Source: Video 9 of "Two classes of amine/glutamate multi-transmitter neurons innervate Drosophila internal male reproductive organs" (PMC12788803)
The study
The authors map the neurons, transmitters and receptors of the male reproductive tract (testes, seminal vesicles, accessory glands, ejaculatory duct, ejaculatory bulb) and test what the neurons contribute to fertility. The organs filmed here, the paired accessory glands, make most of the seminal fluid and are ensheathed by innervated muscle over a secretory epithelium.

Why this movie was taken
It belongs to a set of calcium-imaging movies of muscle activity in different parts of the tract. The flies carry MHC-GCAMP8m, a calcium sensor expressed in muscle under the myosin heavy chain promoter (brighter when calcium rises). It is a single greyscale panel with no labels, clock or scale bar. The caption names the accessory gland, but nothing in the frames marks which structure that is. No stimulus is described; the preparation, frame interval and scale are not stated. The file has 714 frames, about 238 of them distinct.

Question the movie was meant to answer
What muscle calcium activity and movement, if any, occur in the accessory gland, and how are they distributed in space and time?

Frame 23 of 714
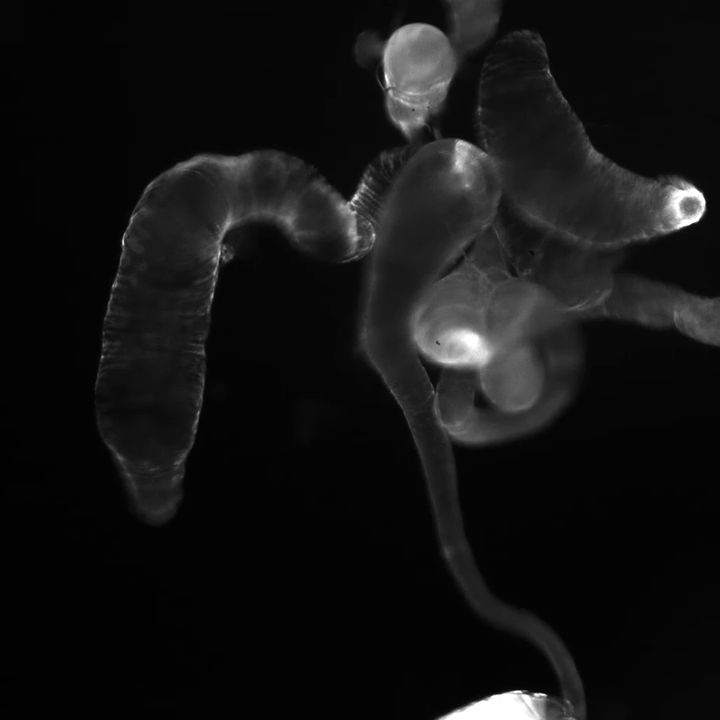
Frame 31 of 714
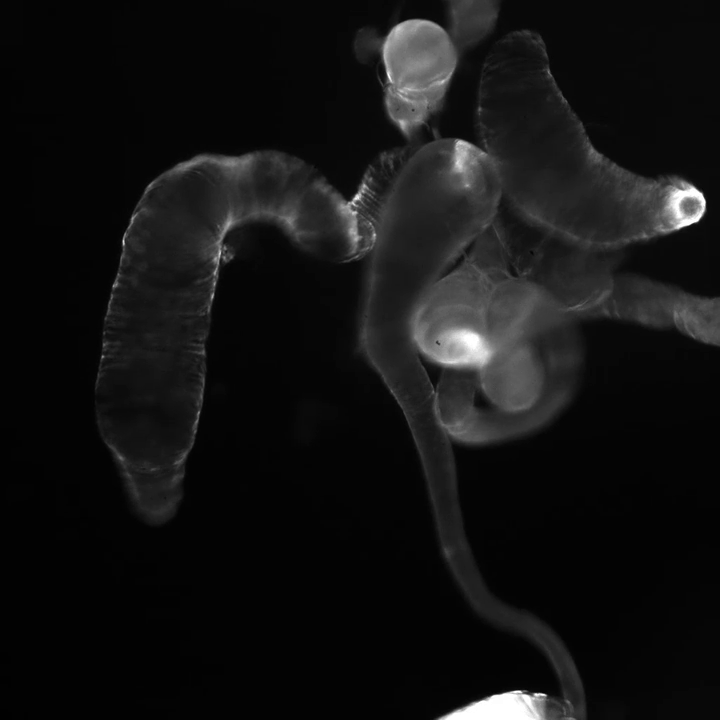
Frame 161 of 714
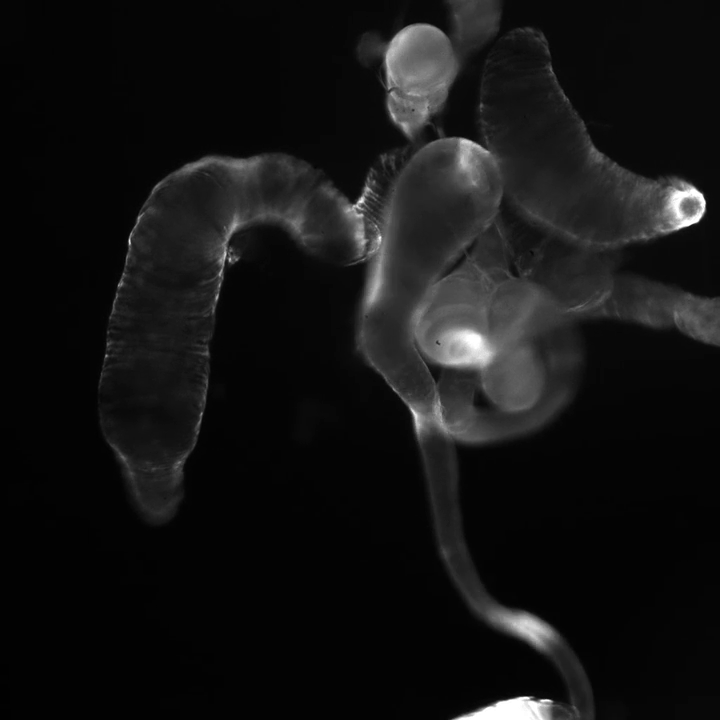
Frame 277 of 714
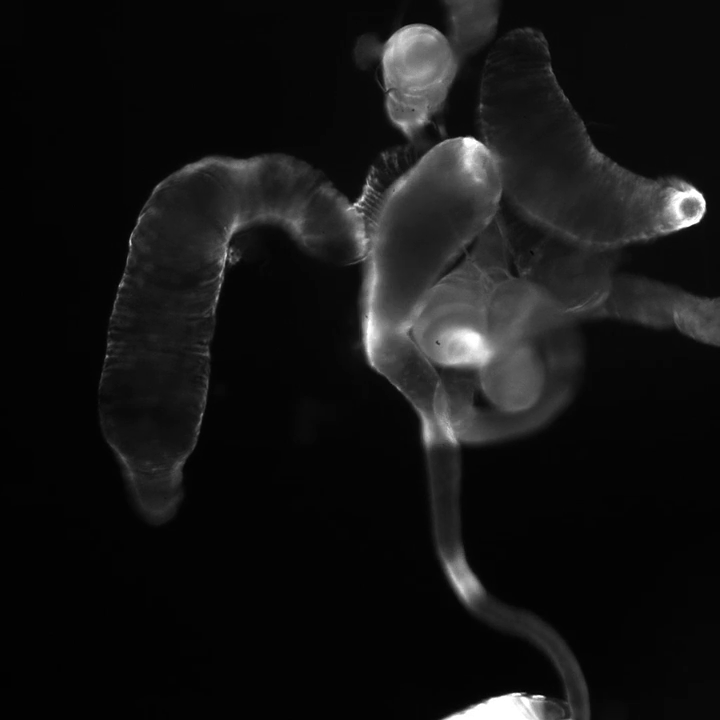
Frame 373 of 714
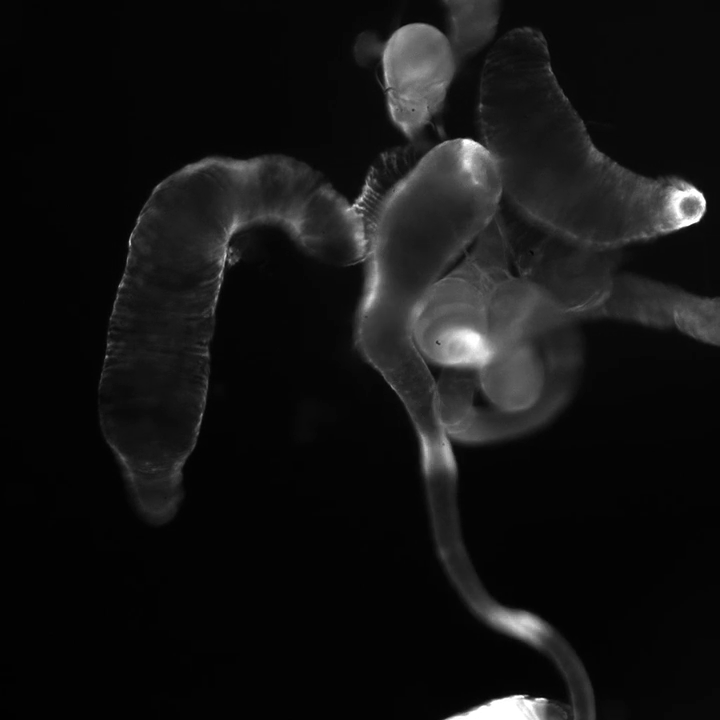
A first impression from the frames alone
Dome flashes launch waves about 2:1, then initiation hands over to a second site above the bend. The dome flashes about every 18 frames, but early on only about every second flash becomes a travelling wave. Dome-launched calcium then creeps more slowly down the outer wall and stalls, while the zone above the bend begins to fire before it can arrive. The dome is silent after about frame 367 and pumping continues. This resembles conduction block with a subsidiary pacemaker taking over, as in heart or gut, but shifting nerve drive would look the same. The dome flashes start at a permanently bright patch, which may mark thicker or specialised muscle.

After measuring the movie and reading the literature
Ejaculatory duct waves can start mid-duct
In one filmed fly duct, muscle waves first ran down from the top, then 13 of 16 began at or near a spot lower on the wall and went on after the top fell silent; a second film also showed waves starting in the duct wall, and a third did not.

What is missing comes first: no cut, ligation, nerve block or stretch control exists here, and the handover comes from one recording. The cause is untested.

The source paper says waves in the male fly's ejaculatory duct start not in the duct but in the seminal-vesicle sphincter at its top. Video 9, captioned as accessory gland, mainly shows the duct at work.

The observation holds. In a kymograph of the outer wall, the dome flashes 15 times between frames 77 and 365; 9 flashes spread and 6 do not, alternating strictly only from 131 to 317. Of 16 waves in the lower duct, the first three enter from above. The other 13 begin about 280 pixels down the image, 11 of them tightly, one at two spots and one loosely. Seven start after the dome's last flash, the first of these while the dying dome wave is still visible. One clearly runs upward.

The reader proposed conduction block with escape. The data fit two weakly coupled sites, with a less simple order. Dome transit had already slowed, from 15.2 to 22.6 frames, before the handover. But at wave four it was unchanged (23.1) when the lower site took the lead, 26.3 frames after its own last beat, while the dome's interval had stretched to 31.2. The shift is graded over waves 3-6. Outright failure of dome waves came later.

Other movies split. In Video 6 all 6 duct waves start in the duct wall against 40 sphincter pulses, and the last follows the final pulse by 30 frames. Two of the six begin within two frames of a sphincter pulse; the phases are spread, but five are too few to exclude weak coupling. The gaps are irregular, so this spot is not a steady or faster pacemaker. In Video 7 all 14 waves come from the top, and the duct stays quiet in gaps near 100 frames. Videos 3-5 could not test this. In total 19 of 36 waves, in 2 of 3 readable recordings, start in the duct wall.

So the sphincter does drive the duct, but is not its only starting site. That is seen. An intrinsic pacemaker in the wall is my inference; stretch, local transmitter release and dissection damage remain open. Nerve drive is less likely if the cited nerve-cutting result holds.

The nearest paper opened is the source itself. Rhodnius ducts contract spontaneously in vitro, so the finding is a new case of a known kind. New here are duct-wall starts, skipped beats and one handover, none described in the passages read.

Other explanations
(a) Local stretch or filling, or bending at this segment, triggers the lower site: about 13%. It fits the irregular Video 6 waves; it fits less well with 7 lower-site starts after the dome's last flash. Untested.
(b) Nerve drive or release from terminals: about 10%. The source cites nerve-cut persistence of duct waves (Norville et al. 2010, not opened). Untested here.
(c) Conduction block first, then escape at a subsidiary site (the reader's order): about 10%. For: transit lengthened 15.2 to 22.6 before the handover. Against: wave 4's dome transit was unchanged (23.1) when the lower site took the lead.
(d) Undetected conduction from the dome: about 2%. Against: 16 lower beats to 9 dome waves, and onset order. The bright gland neck hides part of the path.
(e) Drift or display artefact: under 1%.
Dissection damage or dying tissue as the reason for the lower focus is compatible with the main explanation and cannot be excluded.

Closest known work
PMC12788803 (opened), nearest: same sensor and tissue; sphincter starts the duct waves. Left as new: duct-wall starts in 2 of 3 readable recordings, skipped beats at the top, and one handover.
PMC12324174 (opened, preprint): same statements.
PMC10146185 (opened, passages): Rhodnius ejaculatory duct contracts spontaneously in vitro, 5.7 per minute, as do seminal vesicle and transparent gland. So a duct with its own rhythm is known in another insect; no site mapping or handover in the passages read.
PMC9614935 (opened, passages): mouse renal pelvis; ectopic starts and retrograde peristalsis discussed, not observed.
PMC10844222 and PMC7600536 (abstracts only): several pacemakers in anal sphincter; a dominant lymphatic pacemaker.
PMC7235380 (abstract only): peptides and beetle ejaculatory duct.
Norville et al. 2010: not found in the search.

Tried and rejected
Continuation from the dome out of focus: rejected on onset order and counts. Drift: small. Exact 2:1 throughout: rejected. A general 'faster site leads' rule: rejected, since Video 6's duct is much slower than its sphincter. Two-way waves as a general feature: narrowed to 1 clear case. Video 3 kymographs: no readable origin; Videos 4-5: no clearly resolved duct. Accessory-gland trigger: gland-neck trace shows no matching rhythm.

